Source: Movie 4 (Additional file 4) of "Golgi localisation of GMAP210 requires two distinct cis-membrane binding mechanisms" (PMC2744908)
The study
GMAP210 is a long coiled-coil protein of the Golgi apparatus. The authors express truncated and fused pieces of it in cultured human RPE1 cells (non-transformed, hTERT-immortalised retinal pigment epithelium) to learn how each end of the protein behaves in living cells.

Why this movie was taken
It follows both ends in one live cell while nocodazole, a drug that depolymerises microtubules, is present; a companion movie shows a cell without the drug. The cell transiently expresses Nter-DsRed (red, amino acids 1-375 of GMAP210) and GFP-Cter (green, amino acids 1778-1979); yellow means overlap of the two colours. No separate Golgi or microtubule marker is included. Single merged panel; the file opens with a text title card. Fluorescence microscopy at 37°C, one image every 5 min; the printed clock reads 140 min in the last frame. The time of drug addition relative to the clock and the scale are not stated.

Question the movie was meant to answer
How are the red and green signals distributed, relative to each other and within the cell, during nocodazole treatment, and does this change over time?

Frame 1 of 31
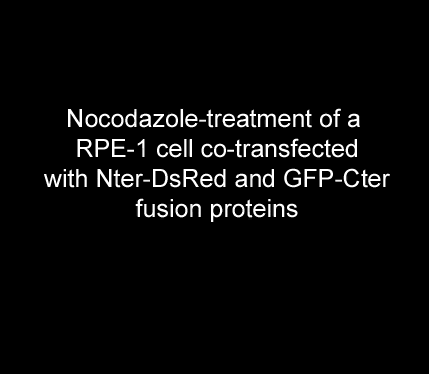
In an RPE1 cell, the Golgi is normally a ribbon of linked cisternal stacks held near the centrosome. Dynein carries Golgi membranes inward along microtubules, while secretory cargo arrives from ER exit sites spread through the cytoplasm. GMAP210 is a long coiled-coil tether on the cis side of the Golgi. In other work, its extreme N-terminus carries an ALPS motif that senses highly curved, loosely packed membrane, such as that of small vesicles, and its C-terminal region contains a GRAB domain that binds Arf1-GTP; the C-terminal region has also been linked to γ-tubulin and the centrosome.

Here the two ends are expressed as separate proteins, so each must find its target without the central coiled coil joining them. Nocodazole tests whether their positions depend on microtubules. In other mammalian cells, it disperses the ribbon over tens of minutes to a few hours into ministacks near ER exit sites. If both ends bind the same membranes, they should scatter together; if they prefer different membranes, or one stays at the centrosome, they may separate.

This frame is only the title card, confirming the drug and the two constructs. It shows no cell, so neither the starting distribution of the two ends nor the state of the Golgi can be judged yet.

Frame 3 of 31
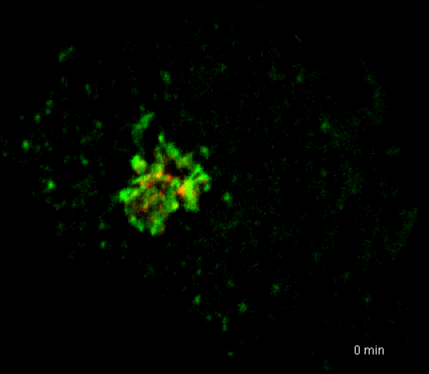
At the start of the clock, both GMAP210 ends sit on one compact, lobed structure, probably a Golgi ribbon that is still mostly gathered, so the drug has had little visible effect yet. About three quarters or more of the membrane-bound GFP-Cter and nearly all Nter-DsRed lie in this central region. Faint Cter speckle and puncta continue across the weakly labelled area beside it, so the nucleus cannot be picked out from these labels.

Even here the two ends do not fully coincide. Cter covers most of the structure, including its outer lobes and projections, whereas Nter is concentrated in small patches and a fainter haze toward the interior, overlapping Cter only in places. The intact ribbon of the drug-free companion cell shows the same Cter rim and Nter-rich interior, so the drug does not create this arrangement. The ends may prefer different membranes or subdomains of the Golgi.

Cter also marks scattered puncta far from the Golgi, with little or no detectable Nter; the companion cell has such puncta too. They could be ER-to-Golgi intermediates or carriers that recruit Cter. The weaker DsRed signal could hide some Nter there, and DsRed's tendency to tetramerise could exaggerate its patchiness.

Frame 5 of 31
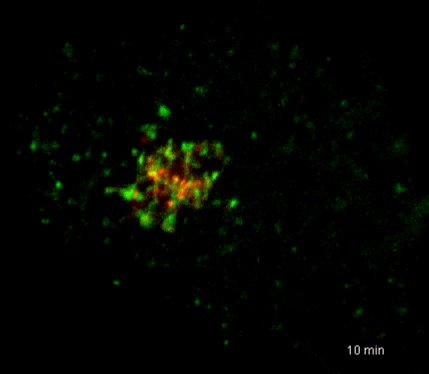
The Golgi ribbon is starting to loosen, as expected if microtubules are being lost and dynein can no longer gather its membranes, though it has not dispersed. GFP-Cter, nearly continuous around the edge at 0 min, now sits in more separate lumps with gaps between them. The elongated Cter element beside the ribbon has given way to two compact bodies by 5 min, and both are still there at 10 min, probably through fission or retraction.

Nter-DsRed stays mainly in the interior of the Golgi and stands out more against Cter, while the outer lumps are still Cter-rich. This could mean that Nter membranes are more exposed or that Cter is leaving, but a focus shift could also do it. One faint Nter patch now adjoins a detached body without clearly overlapping it.

Several bright, distant Cter puncta keep their spacing over 10 min. That favours sites near ER exits over long-range carriers, and they still lack detectable Nter.

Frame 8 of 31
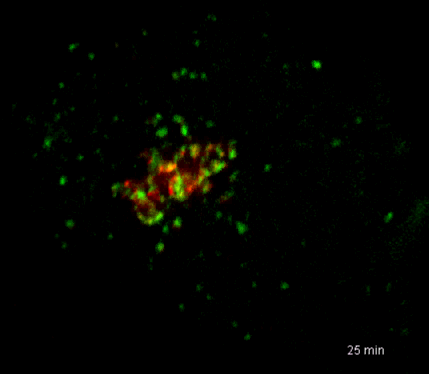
The Golgi ribbon is breaking up at its edges while its core stays together, an early, partial stage of nocodazole dispersal. By 25 min more compact GFP-Cter bodies lie just outside it, probably pieces pinched off the rim, although membranes stalled on their way in would look the same. At 15 min a thin Cter tubule projected from one corner and was gone by 20 min. Tubules usually extend along microtubules, so some may have survived, but a strand stretched between separating membranes is also possible.

Nter-DsRed remains mostly in the core, beside Cter more than on it; in one lobe at 25 min, Cter rims a dim Nter-containing interior. A few nearby fragments now carry weak Nter, often on one side, so some pieces probably leave with both domains.

Distant puncta remain essentially Cter-only. Two near one side of the cell persist with little drift, but others appear or vanish between frames, so my earlier stationary-site reading fits only some of them.

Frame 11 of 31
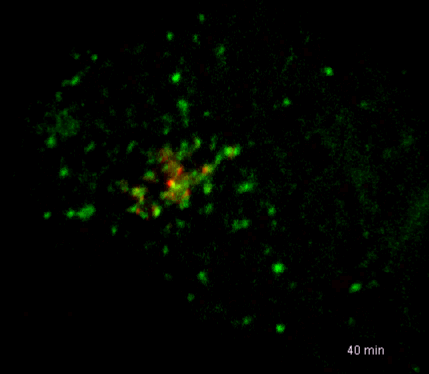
The Golgi core itself is now coming apart, so dispersal has moved beyond the rim. The broad lobed ribbon of 25 min is thinner and more open by 35 min. At 40 min it is a smaller central remnant with a beaded arm on one side and nearly separate pieces on the other, as expected when cisternal stacks lose their links and dynein can no longer regather them. At 30 min a thin GFP-Cter strand joined two bodies just outside the ribbon, and it had gone by 35 min, so some fragments probably separate by thinning and fission.

Nter-DsRed follows the remnant and its nearest fragments, in small patches beside or partly over Cter. At 35 min, when Nter is strong across the image and Cter weak, many detached Cter bodies, including some far from the Golgi, show weak Nter; at 40 min, with the balance reversed, most of them look Cter-only again. These bodies may therefore carry a little Nter that usually falls below detection, although leakage of the Cter signal could contribute. They could be pre-Golgi membranes near ER exit sites or young ministacks. Nter's apparent rise and fall is not evidence of binding or release.

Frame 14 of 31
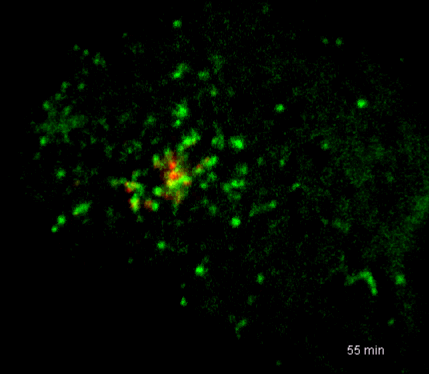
The Golgi remnant keeps losing its outer parts while a compact core holds, so breakup now looks gradual. The beaded arm of 40 min opens into separate pieces by 45-50 min. By 55 min Cter-rich bodies ring the core with clear gaps, as expected when ribbon links fail and dynein cannot regather the pieces.

Nter-DsRed stays largely in the core and the fragment group beside it, where Nter and Cter often sit side by side. That arrangement persists as the pieces become better resolved, favouring distinct membrane subdomains over simple blur, though movement between the two exposures could contribute. Some pieces from the arm carry faint Nter at 45-50 min and little at 55 min, but the overall signal balance shifts again, so this need not mean release.

Far from the Golgi, a compact Cter body appears to become a rod at 50 min and a bent tubule at 55 min, without detectable Nter. A motor on surviving microtubules might pull it out, or neighbouring membranes may have fused.

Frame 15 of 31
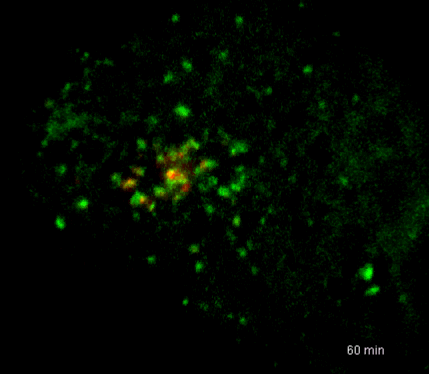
Dispersing Golgi membranes are rounding up into separate bodies, though the central remnant has not dissolved. By 60 min the fragment group beside it has resolved into several distinct pieces. Most still carry both ends, with Nter-DsRed as a patch on or beside GFP-Cter. One piece on the opposite side keeps its Nter patch facing the core and its Cter facing outward, as at 55 min. This suggests that small fragments can retain both membrane domains, so breakup does not simply sort Nter and Cter into different pieces.

The distant bent Cter tubule has been replaced by two compact bodies at the same site, most simply by fission or by collapse after losing its support. A short-lived tubule fits either.

Several distant Cter bodies hold their places while others appear or vanish, too sparsely sampled to track. Most still lack Nter; two nearer the Golgi show a hint of it, close to noise.

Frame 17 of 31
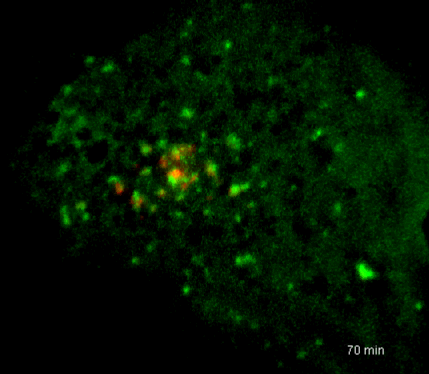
The Golgi core is thinning into a few loosely joined clumps, and fragments that have already separated keep both domains. In the fragments beside the core, Nter-DsRed stays as a patch against GFP-Cter through 65 and 70 min. One Cter body farther out, without clear Nter at 60 min, has a hint at 65 and a patch on one edge at 70. It may be acquiring Nter, or may have turned or been joined by an Nter-bearing fragment.

Distant membranes still change shape. A thin Cter strand at 65 min gives way to a short, thick body nearby at 70. The two bodies left where the bent tubule lay are a single mass from 65 min, so my fission reading is weakened: they may have fused, or been connected out of focus.

At 70 min diffuse Cter rises throughout the cytoplasm, outlining dark spaces that are probably unlabelled organelles. Cter may be leaving membranes, but an abrupt cell-wide rise could also reflect focus or display scaling.

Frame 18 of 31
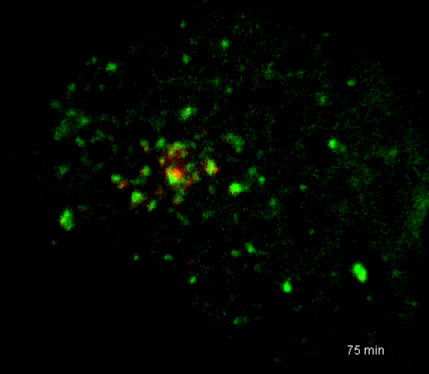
The drop in diffuse GFP-Cter corrects my suggestion that Cter might be leaving membranes. The cytoplasmic haze of 70 min has largely gone by 75 min, while the Golgi core keeps nearly the same Cter brightness throughout, so a passing focus or display change that exposed a cytosolic pool explains it best. The drug-free companion cell also shows such haze, varying between frames.

Dispersal itself advances little. The core remains a small cluster, with dim Nter-DsRed between and beside Cter lumps. Surrounding fragments keep both domains side by side, and in one the Nter patch now sits on the outer edge, as if the fragment had turned or its domains had rearranged.

Fragments may also be merging. Near the cell edge, an elongated Cter body and two small neighbours, one of them with weak Nter at 70 min, give way to one larger body with an Nter patch, consistent with fusion or clustering. Elsewhere, a short, thick Cter body gives way to two puncta, probably by fission. The largest distant Cter body holds its place and carries weak Nter at 70 and 75 min where none was seen at 65. That could be real recruitment or a faint signal crossing the detection limit.

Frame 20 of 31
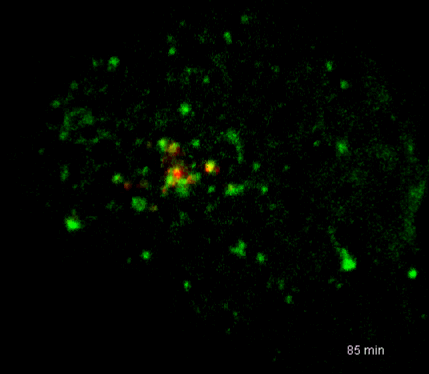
The central Golgi remnant barely disperses further, but the membranes around it keep remodelling. The largest distant GFP-Cter body, which had held its place, shifts slightly toward the cell interior by 80 min, and at 85 min a thin, tapering tubule projects from it in the same direction. A motor could be pulling on a surviving, drug-resistant microtubule, although actin-based pulling or a strand left by fission would also fit. The weak Nter-DsRed on this body at 75 min is slightly stronger at 80 min, then falls to background at 85 min. Because Nter looked stronger relative to Cter across the whole cell at 80 min, neither change is good evidence for recruitment or loss.

Near the core, one compact fragment retains both domains throughout, with overlap and an Nter patch on its edge, so partial separation persists within a small Golgi fragment. Farther out, small Cter bodies give way to faint strands at 80 min and a three-lobed cluster at 85 min, probably by clustering or fusion. Most distant Cter membranes still lack clear Nter.

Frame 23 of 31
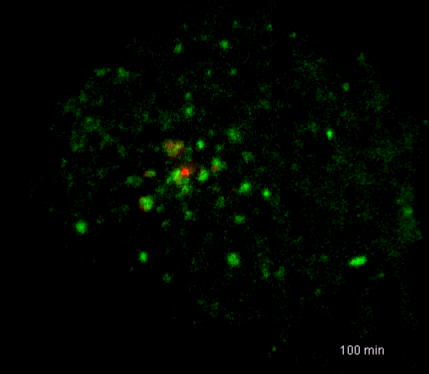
The Golgi core now looks like two lobes, but a full division is not established. The Nter-DsRed haze between them drops from about two fifths of the weaker lobe's brightness at 90 min to about a tenth at 95-100. Total Nter also falls by about half over the same frames, so a thin bridge could have slipped below detection. The upper lobe mixes both ends. The lower one keeps a compact, Nter-rich spot against GFP-Cter throughout, a persistent membrane subdomain or perhaps a DsRed aggregate. Without a marker, it cannot be assigned to the centrosome.

Fragments also coalesce. A Cter body near the core, with a small Nter-bearing neighbour at 85 min, gains Nter-containing extensions at 90-95 and becomes one rounded body with Nter on its edge by 100. Fusion or docking could thus bring Nter to Cter membranes, though direct recruitment remains possible.

Farther out, the three-lobed Cter cluster compacts into one body, supporting clustering or fusion. The tapering tubule is gone by 90 min, leaving a rod that stays near its earlier site, so any pull was brief. The rod shows faint Nter at 90 min and none by 100, as the whole Nter signal dims.

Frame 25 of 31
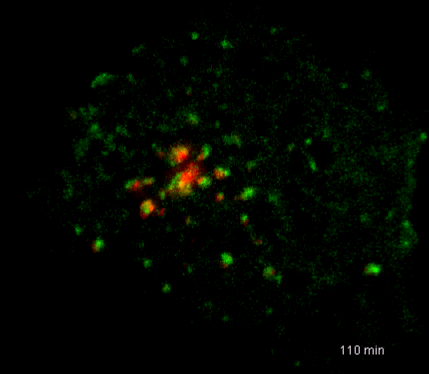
Nter-DsRed becomes visible on more Golgi membranes far from the core, often as a patch against GFP-Cter rather than full overlap, which repeats the core's pattern. A distant Cter body that stays put between the core and the cell edge has a hint of Nter on one side at 105 min and a clear patch by 110. The former rod, shorter by 105, has Nter at one end then and across much of its length, brightest at one edge, at 110. Patches face different directions on different bodies, so a fixed offset between channels cannot explain them all.

This need not be arrival. Total Nter signal rises about fivefold from 100 to 110 min, on core and fragments alike, and similar weak Nter showed on distant bodies in earlier bright-Nter frames. Focus or display scaling has probably exposed Nter that was too faint to see, so my "Cter-only" label partly reflects detection limits. Maturing ministacks gaining Nter by fusion or recruitment remain possible.

Nter haze bridges the two core lobes again at 110 min, at about a quarter of the weaker lobe's brightness. The lobes may have stayed connected all along, or have drawn close again.

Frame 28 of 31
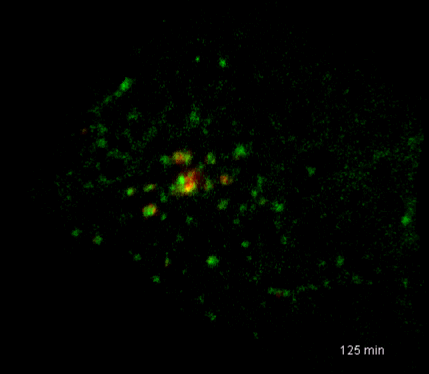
The Golgi fragments keep dividing, while far from the core some GFP-Cter membranes draw out into long strands. Beside the core, an elongated fragment stretches at 115 min into a Cter-bright end joined to a thin, Nter-containing strand. By 120 it is two bodies, still apart at 125, so this fragment probably split by thinning and fission. Little Nter-DsRed is seen between the core lobes at 120-125, but total Nter is low again, so separation is not proved. Most of the remaining Nter is in the lower lobe.

On the Golgi's side of the cell, the margin keeps drawing in toward the core, a retraction under way since about 75 min. A Cter body on that margin lengthens into a strand lasting through 125 min. Near the opposite edge another strand, curved at 120 and beaded at 125, keeps roughly the same course. Outlasting the earlier tubules, they could follow drug-resistant microtubules or cortical actin, though rows of separate puncta are possible.

The stationary distant body loses its clear Nter patch from 115 min, while a tiny body near the retracting margin shows Nter at 115 and again at 125. Nter dims in the core too, so release cannot be inferred.

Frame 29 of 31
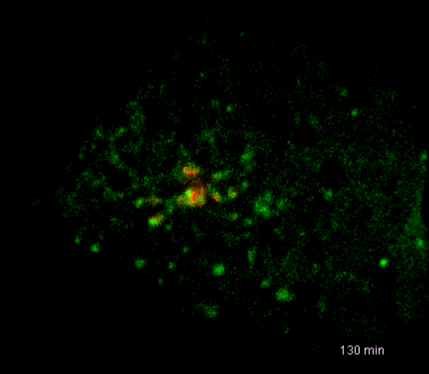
The two-lobed Golgi core and its close fragments are now changing little, while the long GFP-Cter strands farther out do not last. By 130 min the beaded strand is gone and a compact body lies close to its former course, so it may have retracted or fragmented after losing a support, though it could also have left focus. That weakens my case for stable, drug-resistant tracks. Several small Cter bodies between core and periphery give way to one lobed cluster, probably by docking or fusion.

Nter-DsRed stays on the core and close fragments, still abutting Cter in the lower lobe. Of two fragments beside the core, the inner one now carries more Nter and the outer one less. Membrane exchange could do this, but so could turning or trading places between frames.

Core, fragments and distant membranes all shift the same way, suggesting drift, but the margin on the Golgi's side moves in farther than the core, so the cell is also contracting there. In other cells, microtubule loss frees GEF-H1, which activates RhoA and actomyosin (PMC7399486); that is a plausible cause, not tested here. Diffuse Cter rises modestly cell-wide, so release from membranes cannot be inferred.

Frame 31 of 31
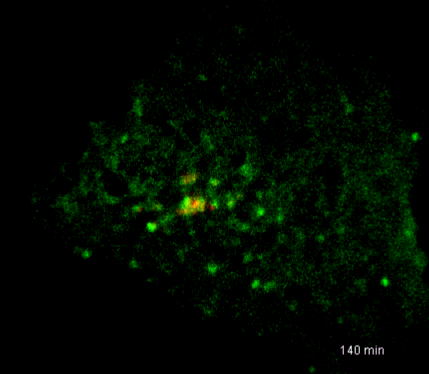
The Golgi ends as a compact two-lobed remnant among scattered fragments, so dispersal is substantial but incomplete at 140 min. Nter-DsRed brightens at 135 min, bridging the lobes with haze and showing patches on several fragments and near a pair of GFP-Cter bodies toward the cell edge. By 140 min the bridge and those distant patches are not clear and one close fragment looks almost purely Cter. Total Nter falls by more than half and diffuse Cter rises in the same frame, so focus or display scaling may explain this better than binding and release. Whether the lobes are separate stays open. The cell margin beside the Golgi has come much closer to the remnant since 55 min.

Over the whole movie, both ends stay on the remnant and on many fragments, usually as adjoining patches with partial overlap, while distant bodies are mainly Cter. Most Cter moves outside the central region, whereas most Nter remains within it. The two ends probably prefer different Golgi subdomains, a difference that survives ribbon breakup. Cter's wider reach may reflect binding to pre-Golgi membranes or ministacks, but without markers, and with weak DsRed signal, neither their identity nor the absence of Nter is established.

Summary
The Golgi ribbon normally stays gathered because dynein pulls its membranes inward along microtubules. GMAP210's two ends, expressed separately, show where each binds as nocodazole removes those tracks. At 0 min both ends mark one compact, lobed Golgi, with GFP-Cter broader and Nter-DsRed mainly interior; Cter also marks distant puncta. The rim loosens by 5-25 min and the ribbon opens from about 35-40 min, leaving a central remnant with scattered fragments by 55-75 min. Later, Golgi bodies continue to stretch and apparently divide or merge, while distant Cter membranes briefly form tubules or strands. From about 75 min the cell margin beside the Golgi draws in. At 140 min a two-lobed remnant persists among fragments, so dispersal is incomplete, probably through residual links, surviving microtubules or slow turnover. Whether the lobes fully separated remains uncertain. Cell-wide swings in either signal, such as diffuse Cter at 70 min and strong Nter at 110 min, probably reflect focus or display scaling as much as binding.

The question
Nter and Cter share the Golgi and then many of its fragments, mostly as adjoining patches with partial overlap, but they redistribute unequally. The share of membrane-bound Cter in the central Golgi region falls from about 75-80% at 0 min to about 50% by 15-25 min and 30-40% by 55 min, then changes little apart from fluctuations. Nter stays about 80-100% central throughout (frames 3, 8, 14, 25, 31). Their side-by-side arrangement persists as the Golgi breaks up. Weak Nter appears on distant bodies mainly when Nter is bright overall (35-50, 70-80, 105-115 and 135 min) and is mostly lost in dim frames such as 120 and 140 min, so it is near the detection limit and lasting redistribution is unproven. Nter in most later frames is also weaker than in the first 35 min, for which bleaching, scaling or loss are all possible. The drug-free companion cell keeps its ribbon, with a Cter rim and Nter-rich interior, for 205 min. The breakup therefore fits a drug effect, while the separation of the ends does not need the drug; but this is one cell per condition, without Golgi, ER-exit-site or microtubule markers or a stated time of drug addition.

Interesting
1. Single fragments keep Nter beside Cter, with patches facing different ways (65-70, 110 min). Small Golgi fragments may retain distinct membrane domains. Moderate confidence, because fragments could move between exposures and DsRed can aggregate, though no consistent channel offset was found. Test with simultaneous two-channel imaging, monomeric or swapped tags, and super-resolution with cis-Golgi, trans-Golgi and ERGIC markers.

2. Cter tubules and strands form despite the drug (55, 85, 120-125 min). They could follow resistant microtubules or actin, or be membrane necks before fission. Low to moderate confidence, since 5-min sampling misses their growth. Test with rapid imaging of labelled tubulin and actin, plus acute actin disruption.

3. The cell margin beside the Golgi retracts toward the remnant (about 75-140 min). Loss of microtubules may raise contractility through GEF-H1 and RhoA, as reported in other cells (PMC7399486), which could also crowd the membranes there. Moderate confidence in the retraction, since part of the late shift is drift; low in the cause. Test with a membrane marker, a RhoA sensor and a ROCK inhibitor.

